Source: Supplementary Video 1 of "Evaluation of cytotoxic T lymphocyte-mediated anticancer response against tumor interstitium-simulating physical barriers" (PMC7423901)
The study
The authors culture mouse cytotoxic T cells and mouse liver cancer cells in neighbouring channels of a microfluidic device, joined only by narrow slits, and film them to study how physical barriers like those around solid tumours affect the T cells.

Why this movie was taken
It is an example recording without added pressure in the cancer-cell channel. The file has little caption; from the text and arrow it should be the pairing of 2C CD8+ T cells with BNL liver cancer cells, which the T cells recognise allogeneically. Phase contrast, 10X, no fluorescent marker. Top: T-cell channel. Bottom: cancer-cell channel, with BNL cells attached to the glass. Between them is a 30 µm thick PDMS wall crossed by slit channels 2 µm wide and 5 µm high. T cells average 7–10 µm. In the matching figure a yellow arrow marks one T cell and a red arrow one BNL cell. Images were taken every 30 s; the printed clock is hh:mm:ss, from 09:55:00 to 24:29:00. No scale bar is visible in the frames seen.

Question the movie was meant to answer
How do the T cells behave around the slits and the cancer cells, and does the state of the cancer cells change over time?

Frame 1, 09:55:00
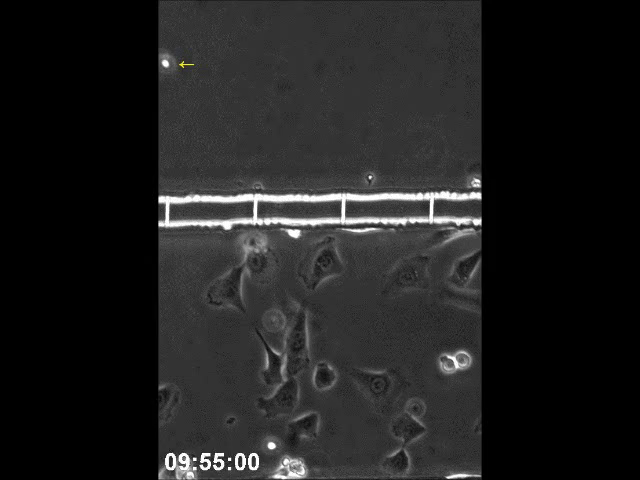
Two cell populations share medium here but are separated by a wall that a T cell can cross only by deforming strongly. The 2C CD8+ T cells should recognise the foreign MHC class I on BNL cells; in other work, this receptor sees H-2Ld, and contact triggers perforin and granzyme release or Fas-mediated death. To reach its target, a 7–10 µm T cell must push through a 2 µm slit, where its nucleus is probably the hardest part to squeeze. The movie tests whether T cells find and cross these gaps, and whether the cancer cells then change.

At this point the T-cell side is sparse: the arrowed T cell is compact, rounded and far from the wall, while one or two small bright bodies, possibly T cells, sit near it. No cell is recognisable inside a slit. Most BNL cells look healthy, spread and flat with pointed protrusions and visible nuclei, which implies working adhesions. Two rounded cells pressed together are probably finishing division, though a single frame cannot prove it. A pale granular cell near the wall and a vesicle-filled cluster deeper in the channel may be dying or dead, so some damage may predate any contact seen here. A small bright cell among the BNL cells could be a T cell already across, or a dead cell.

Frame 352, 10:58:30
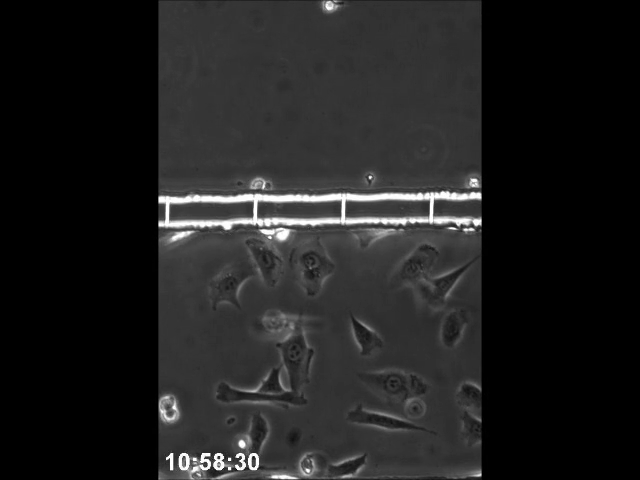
A T cell has now squeezed through the wall and reached a cancer cell. The arrowed cell lands on the PDMS by 10:04, apparently glides along it past one slit, turns back and gathers at the slit's mouth by 10:17. Its body there shrinks while the slit's flanks darken at 10:19–10:20, and by 10:22 a T cell emerges directly beneath: a passage of about five minutes, so the nucleus was deformable enough. By 10:24 the authors' arrow marks it touching a spread BNL cell. It darkens, hugs the target by 10:34 and overlaps it beside the nucleus by 10:58, probably reflecting synapse formation after allo-MHC recognition. The target is still spread, so no killing is visible yet.

A second T cell approaches, changing between elongated and round, and by 10:45 sits at another slit mouth, where it remains, perhaps held up by its nucleus.

The earlier rounded pair separated and respread, confirming division; another cell rounds up and becomes a doublet, so BNL cells are still proliferating. The pale granular cell by the wall keeps changing shape and position, so my suggestion that it was dying now looks doubtful.

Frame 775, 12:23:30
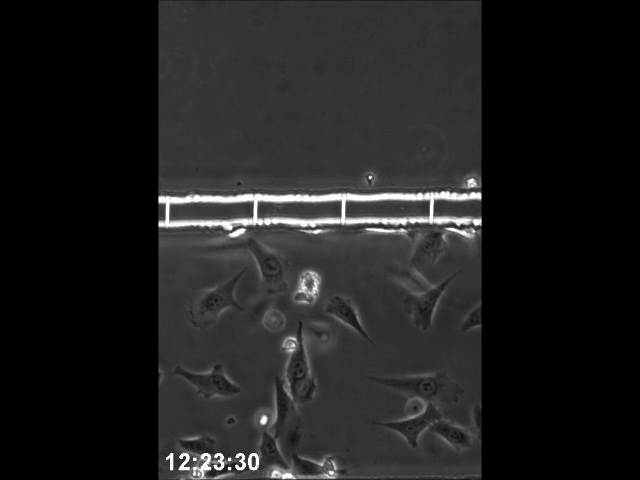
The contacted BNL cell has now died, apparently under T-cell attack. From 11:13 to 12:20 the T cell keeps its hold, shifting over and around the target's nucleus and briefly bulging from its edge at 11:32–11:35 and 11:45, while the target narrows but stays attached. Between about 12:21 and 12:23 the target collapses into a bright, blebbed mass, with a small dark body at its edge that is probably the T cell. Two hours of contact and then collapse within a few minutes fit granule- or Fas-triggered apoptosis: caspases cut adhesions and cytoskeleton, and actomyosin drives blebbing. Neighbours remain spread, so the damage is local, though spontaneous death cannot be excluded.

Another probable T cell appears deep among the BNL cells by 11:57, crawls between them and touches a spindle-shaped one by 12:23. The slit-mouth T cell does not cross: after more than an hour it becomes two similar round bodies at 11:54–11:59, probably by dividing, and these lift off together at 12:07 and leave view by 12:12.

The earlier doublet respreads, and a pale, blurred cell rounds and seems to split by 11:40, so proliferation continues alongside killing.

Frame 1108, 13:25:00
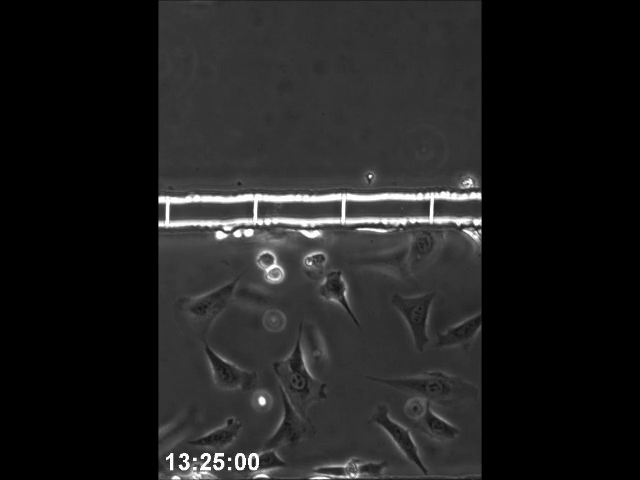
The killed BNL cell now passes from blebbing to membrane failure, while its probable killer moves on. The corpse stays bright and blebbed until 12:55, but by 13:02 it is a dark, shrunken remnant with a pale lobe. That loss of refractility fits secondary necrosis: the membrane leaks, cytosol escapes, and no phagocyte clears the body. At 12:55 a small elongated cell bridges corpse and neighbour, and by 13:02 a bright body sits on that neighbour. This supports the small body at the corpse's edge being the T cell, now engaging a second target. By 13:25 this target's cell body has contracted, leaving a thin tail, though this could be ordinary migration.

The other T cell flattens along its BNL target by 12:32 and probably shifts around the nucleus. That target remains well spread, so contact has not yet killed it.

Near the wall, a BNL cell retracts, becomes a smooth sphere by 13:15 and a doublet by 13:25. Without blebbing, this is mitosis, so cancer cells still divide beside a corpse.

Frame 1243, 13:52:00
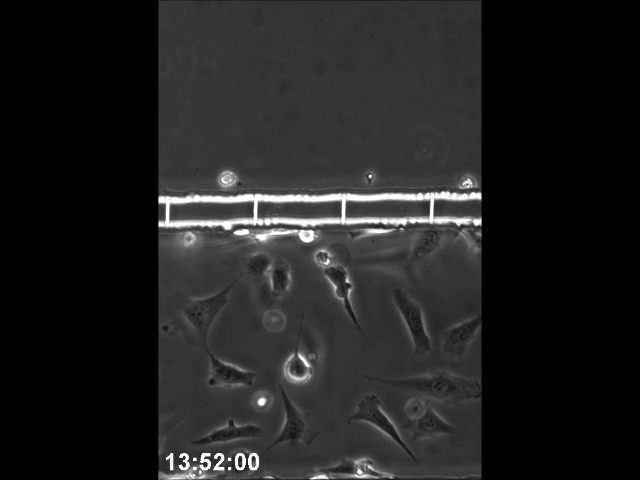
The T-cell side is now delivering a fresh, fast-moving cell to the barrier. A T cell enters the T-cell channel by 13:29 and crosses it elongated, with a small trailing knob, probably the uropod. Scaled to the 30 µm wall, it covers roughly 11 µm/min, fitting amoeboid, actomyosin-driven crawling rather than drift. By 13:45 it flattens against PDMS between two slits, then rounds up by 13:48: it has reached the wall but not an opening.

On the BNL side, the first target's remnant trails a thin, swollen membrane lobe, strengthening the reading of lysis. The second target stays attached but narrows, with its T cell visible as a dark compact body that bulges from the flank at 13:40 and shifts along the cell.

The spindle-shaped BNL cell that the other T cell boarded around 12:25 is well spread until 13:44, contracts within about five minutes and is round by 13:50, hanging from a retraction fibre. About 85 minutes of contact make cytotoxic injury a good candidate, but the smooth outline leaves mitosis possible. The wall-side doublet respreads, confirming division.

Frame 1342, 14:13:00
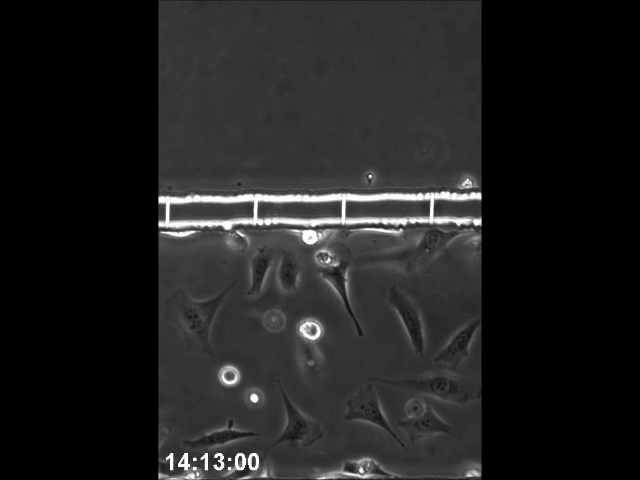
The rounded BNL cell, with its T cell still attached, is now losing its footing. A small granular body, the T cell, clings to its edge from 13:53, shifts around it by 14:03 and moves with it as its retraction fibre disappears and it slides several micrometres. The smooth outline turns bright and irregular by 14:13, without dividing, so early apoptosis gains ground over mitosis, though the clinging body may now lie on top.

Another BNL cell narrows, then rounds up between 13:58 and 14:03. It stays smooth with no visible attacker, so mitosis is likely but unproven.

The second target's T cell stops bulging after 13:53 and probably lies over the thickened cell body; the target stays attached with a long tail, so an hour of contact has not killed it. The wall-side daughters elongate and flatten, rebuilding adhesions.

The T cell at the wall repolarises, moves away and returns to another slit's mouth by 14:00, then vanishes by 14:02; it either entered or left view.

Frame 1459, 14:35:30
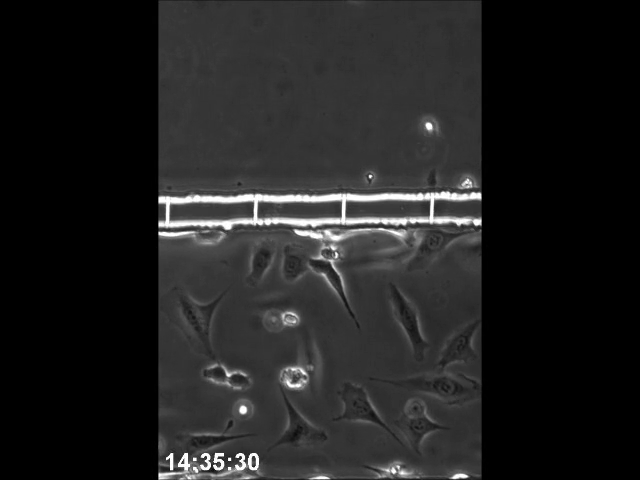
The clinging T cell and its BNL target now part, and the target is dying by apoptosis. At 14:16 a small round body bulges from the rounded cell; by 14:22 it is separate and smooth, while the larger body is covered in blebs and displaced. By 14:35 the small body has elongated and moved away, which supports a T cell releasing its target about two hours after boarding it and makes mitosis unlikely for this cell. This is probably the second kill, by a different T cell from the first, though the lethal hit itself is not visible.

The unattacked rounded BNL cell furrows by 14:19, becomes a doublet and starts respreading by 14:32, confirming mitosis. The earlier second target survives with its T cell still aboard: a dark, compact body reappears at its wall-facing end by 14:22 and reaches toward a neighbour at 14:26–14:35.

On the T-cell side, a dark process lengthens slowly from a slit mouth after 14:19. A BNL cell lies directly beneath and has pointed into that slit since about 12:45, so this is probably a BNL protrusion crossing the barrier. Another probable T cell enters by 14:32, moving at roughly 14 µm/min, though drift is possible.

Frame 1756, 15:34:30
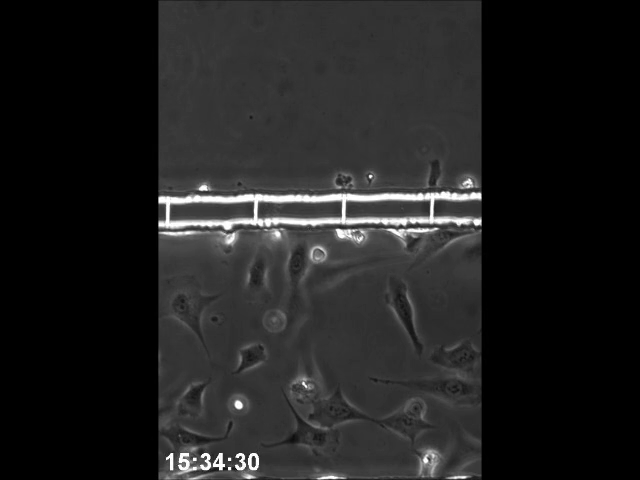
The tailed BNL target now dies as its T cell lets go. It is still attached at 14:52; at 14:53 a dark, round T cell, arrowed by the authors, pulls off its wall-facing end while its body brightens and thins, and by 14:55 a detached, blebbed sphere is all that remains. Collapse within about three minutes after nearly two hours of contact repeats the first kill, and the T cell can be followed from that first corpse, so this is serial killing. The T cell rounds up nearby, touches the sphere again by 15:01, and the sphere then moves toward the wall.

The cell killed by the other T cell swells into large blebs by 14:45, then becomes a granular, low-contrast ghost by 14:58, fitting secondary necrosis. That T cell lingers until about 15:08, then is lost from view.

Division continues: the two daughters crawl apart, stay joined by a strand until 15:17 and are separate by 15:25, consistent with abscission.

The slit-mouth process lengthens steadily, as a BNL protrusion should. At a neighbouring slit, a dark vesicular cluster emerges by 15:20 above dying-cell material: perhaps blebs pushed through. Another probable T cell reaches the wall by 15:34, away from the slits.

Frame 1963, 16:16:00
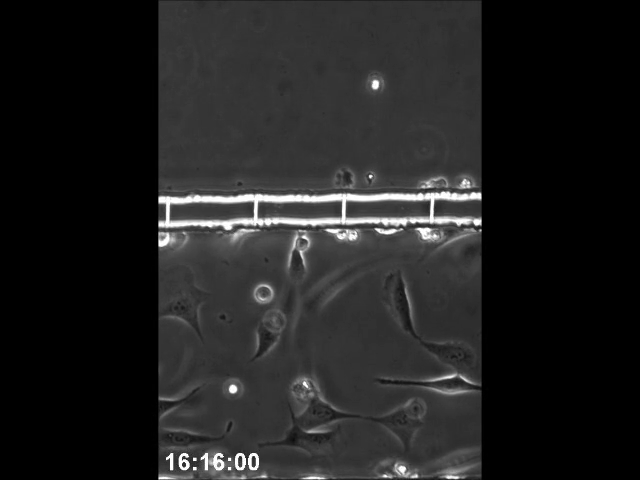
The T cell that killed the tailed cell now engages another BNL cell, just below the wall. Round and quiet since its release, it touches this cell by 15:42, moves to its wall-facing end by 15:49, then darkens and shifts over its upper body by 16:03. The target's spread body shrinks to a narrow teardrop without blebbing, so it is losing adhesion area but is not yet visibly killed.

A nearby BNL cell pulls in to a tail by 15:55 and is a smooth sphere from 16:03. No attacker is visible, so mitotic rounding is likely, though it has not divided.

The slit-mouth process shortens and disappears by 16:03, as the BNL cell beneath that slit collapses between 15:54 and 15:55 into bright, bleb-like material on both sides. This supports a BNL protrusion whose owner died, but whether a T cell caused this is unclear.

The T cell at the wall apparently travels along it, passing slits at roughly 12 µm/min, reaches the vesicular cluster by 15:49, then leaves the wall. Finding an opening does not guarantee entry.

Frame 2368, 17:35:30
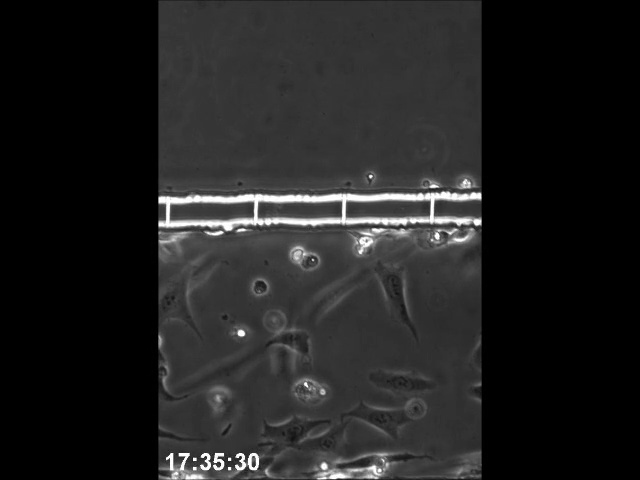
The BNL target under the wall now dies with its T cell still attached. Its spindle body narrows by 16:30, detaches into a smooth sphere by 16:38, then becomes dark and granular by 16:47; the authors' arrow marks the T cell beside it at 16:50. Collapse within about half an hour, loss of refractility and no division suggest cytotoxic killing with membrane failure, though little blebbing is caught. This is the third death the same T cell has accompanied. It remains attached as the corpse turns beside it, so it has not released its target, or is spent.

Correction: the nearby smooth sphere I called mitotic darkens and shrinks by 16:22 without dividing, so it probably died; no attacker is visible.

Other BNL cells are unharmed. One slides sideways and spreads a broad new edge, showing working motility. A spindle-shaped one thickens by 16:30, looks paired by 16:43 and respreads, probably dividing.

The free T cell leaves view by 16:35, and the vesicular cluster lifts away from its slit; no crossing is seen.

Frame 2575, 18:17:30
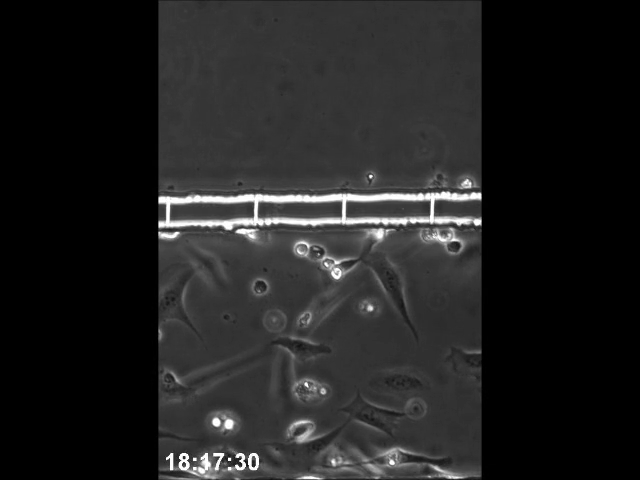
The T-cell response now combines search and attack. A probable T cell, irregular and tailed, passes the edge of the field by 17:56, touches a dark corpse at 18:03 and is well beyond it by 18:11. That speed, roughly 10 µm/min, fits amoeboid crawling, and the brief stop suggests a dead cell does not hold it. Another small bright body reaches a BNL cell by 17:42, passes over it and is free by 18:03, while that cell elongates and stays attached. If it is a T cell, this contact was sublethal; its blurred brightness means it could also be drifting above.

Under the wall by the right-hand slit, a BNL cell touched by a dark compact body from 17:31 rounds up by 17:47, blebs from 17:58 and breaks down. A dark, angular body clings to the debris from 18:11; it is probably a T cell at its kill, though a lysed remnant is possible.

Deeper in the channel, an attached BNL cell contracts sharply between 18:03 and 18:17 into a bright oval with no obvious attacker, so mitosis and early death both remain possible.

The serial killer stays fixed to its corpse. Nearby, a small, narrow BNL cell with two bright bodies at its tip stretches away from the wall.

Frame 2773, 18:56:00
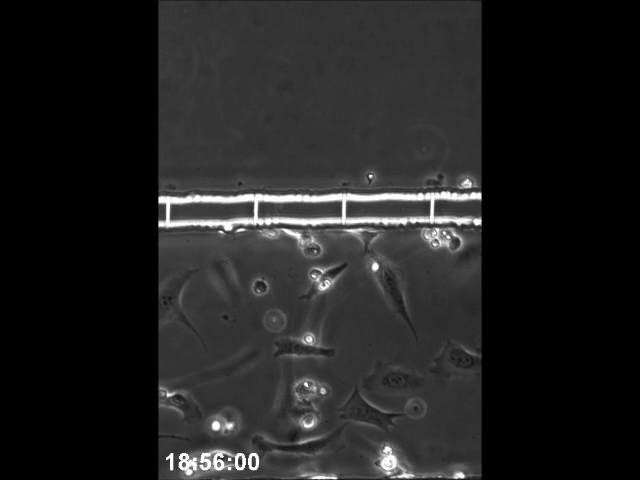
The T cells now probe several BNL cells, but only one contact appears to end in death. Deep in the channel, a spindle-shaped BNL cell with a small bright body, possibly a T cell, on its surface keeps its shape until 18:41, then collapses by 18:48 into a bright, blebbed clump. This fits apoptosis, though the attacker is unconfirmed.

The searching T cell boards another BNL cell by 18:23 and rounds at its tip. By 18:43 that spot is empty and an elongated T cell, either the same one or a newcomer, touches its flank, then rounds there. Rounding suggests a stop for synapse formation; the target stays spread. The blurred bright body reverses course and reaches the wall-side BNL cell, favouring crawling over drift.

Under the wall, the T cell lets go of its corpse at 18:54–18:56, about two hours after that target died, as another small round cell arrives there.

The contracted oval cell becomes a doublet by 18:37, and one half flattens, so mitosis is likely. The small spindle cell carrying two bright bodies pulls free of the wall by 18:30 and extends a second tail. No T cell is seen crossing.

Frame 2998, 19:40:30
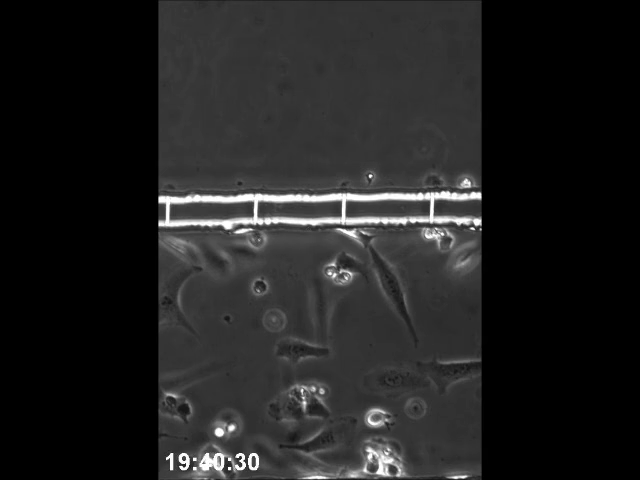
The T cells on the cancer-cell side keep patrolling, and most contacts now end in release. The T cell rounded on a spindle-shaped BNL cell's flank is probably the elongated one at its tip by 19:04, and it is gone by 19:10; the target stays spread, so any synapse was brief and sublethal. The blurred bright body leaves the wall-side cell and passes over a flat one without stopping, at roughly 10 µm/min.

Free of its corpse, the serial killer probably moves along the underside of the wall: the authors circle a bright cell there at 19:04, and by 19:35 it, or a second small cell that joins it at 19:22, stretches against a BNL cell anchored at the slit. The corpse shifts about 50 µm along the wall, probably towed by the second cell at first.

A star-shaped BNL cell narrows from 19:10 and is a bright oval on retraction fibres by 19:32. No attacker is visible, so mitosis and early death both remain possible. The small BNL spindle carrying round bodies retracts its rear and spreads a ragged leading edge, showing working motility. The blebbed clump near the earlier ghost deep in the channel gives way to flattening cells, fitting daughters respreading.

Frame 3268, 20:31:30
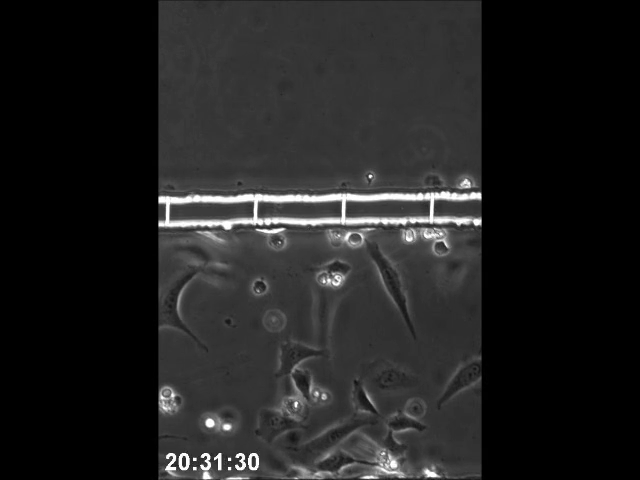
A T cell now accompanies the death of a BNL cell anchored along the wall. From 19:41 the T cell overlaps the target's wedge-shaped end, and at 19:58 the authors circle it as a dark, rounded body there. Between 20:03 and 20:06 the target's bright strip along the wall collapses into a blebbed mass, which fades to a pale ghost by 20:30, while the T cell rounds into a smooth sphere beside it. If it is the serial killer, this is probably its fourth kill; its passage along the wall was partly hidden. At roughly 15 µm it is larger than before, so it may be preparing to divide.

Other BNL cells still divide. The bright oval furrows by 19:58 and its daughters are flat by 20:14, confirming mitosis. A blurred cell below the right-hand wall, probably on another surface of the channel, goes from oval to doublet and respreads by 20:06.

A dark cell pair deep in the channel becomes a blebbed mass by 20:23, fitting apoptosis without a visible attacker. The small BNL cell carrying round bodies touches the large spindle, then retracts. No crossing is seen, and the T-cell channel remains unchanged.

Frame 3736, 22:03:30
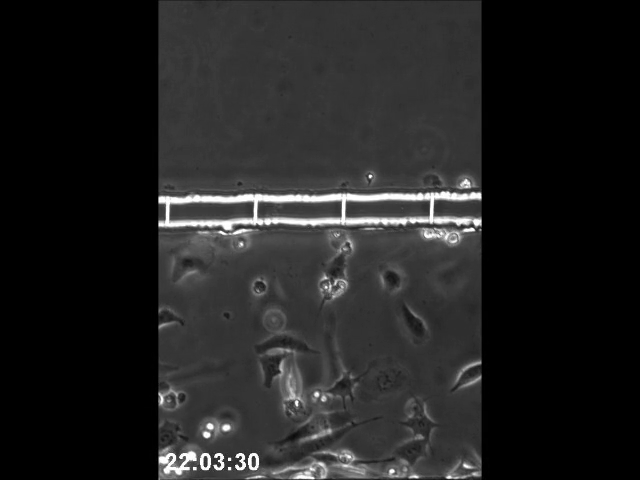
The T cell beside the wall now divides, and its daughters go back to work. The smooth sphere elongates at 20:47 and is a doublet by 20:49, each daughter marked by the authors. They stay rounded, paired and unspread for nearly an hour, as T cells do and BNL daughters here do not, then change shape. One boards the small BNL cell carrying round bodies at 21:44 and crawls down onto it; the other moves to the wall and touches the same cell's tip by 22:02. Dividing amid target contact fits antigen-driven proliferation, though culture activation could also drive it.

BNL cells divide too. The crescent-shaped cell near the wall contracts by 20:47 and splits by 21:17, and its flattening daughters stay joined by a thin strand until it disappears between 21:48 and 22:03, consistent with abscission. The large spindle rounds by 21:01, keeping a tail, and becomes two connected cells by 21:32 that then part. Full respreading argues that neither was under lethal attack.

Near the right-hand slit, a probable T cell alternates between angular and round but stays local. No crossing or new kill is seen.

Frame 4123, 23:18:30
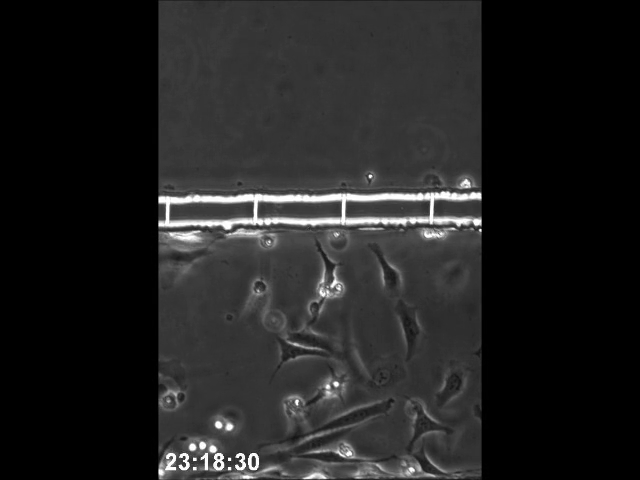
Two T cells now work on one BNL cell without visibly killing it yet. Both daughters lie on the small BNL cell carrying round bodies by 22:10, circled by the authors at 22:19. One holds its wall-facing tip from 22:27; the other flattens over the body, then moves out along the opposite tail by 22:59 and stays there. After more than an hour of double contact the target still lengthens while attached, so any damage so far is sublethal.

Elsewhere BNL cells keep dividing and rebuilding adhesions. At the far side of the channel, an elongated BNL cell rounds by 22:16, becomes irregular by 22:27 and is flat again from 22:40, which fits mitosis, though its sister probably lies outside view. A blurred cell beside two elongated ones also rounds and turns bright and lobed, then disappears by 22:40. Faint streaks there suggest respreading on another surface, but detachment is possible. Two other cells below the wall elongate without rounding up again.

The probable T cell near the right-hand slit is gone by 22:16, destination unseen. A round body under the wall shifts about 25 µm, then partly returns: slow enough to be passive. No crossing is seen.

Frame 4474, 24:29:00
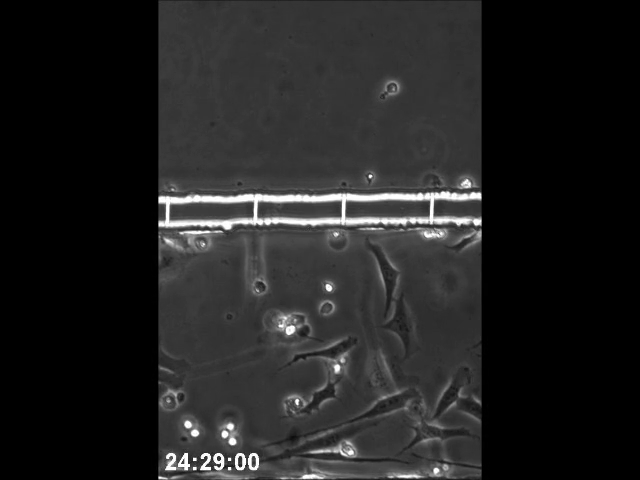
The small BNL cell now dies under the two T cells that have shared it. Between 23:18 and 23:21 its attached, lengthened body collapses into a blebbed clump, and both T cells come off it as small, compact cells. They pair up beside the clump, then from 23:53 separate, elongate, crawl and touch again without spreading, as T cells released from a target should. Roughly 95 minutes of contact by the first and 75 by the second precede the collapse, so damage may have accumulated, though the lethal hit isn't visible.

The upper spindle, touching this clump, narrows from 23:54 and by 24:18 is a dark rounded body with a thin tail. It has lost adhesion, perhaps dying too, though no attacker is clear. The other spindle stays spread and motile.

A probable T cell with a small knob enters the T-cell channel by about 23:55 but stays far from the wall. The recording ends with BNL cells both dying and surviving, and no further slit crossing resolved.

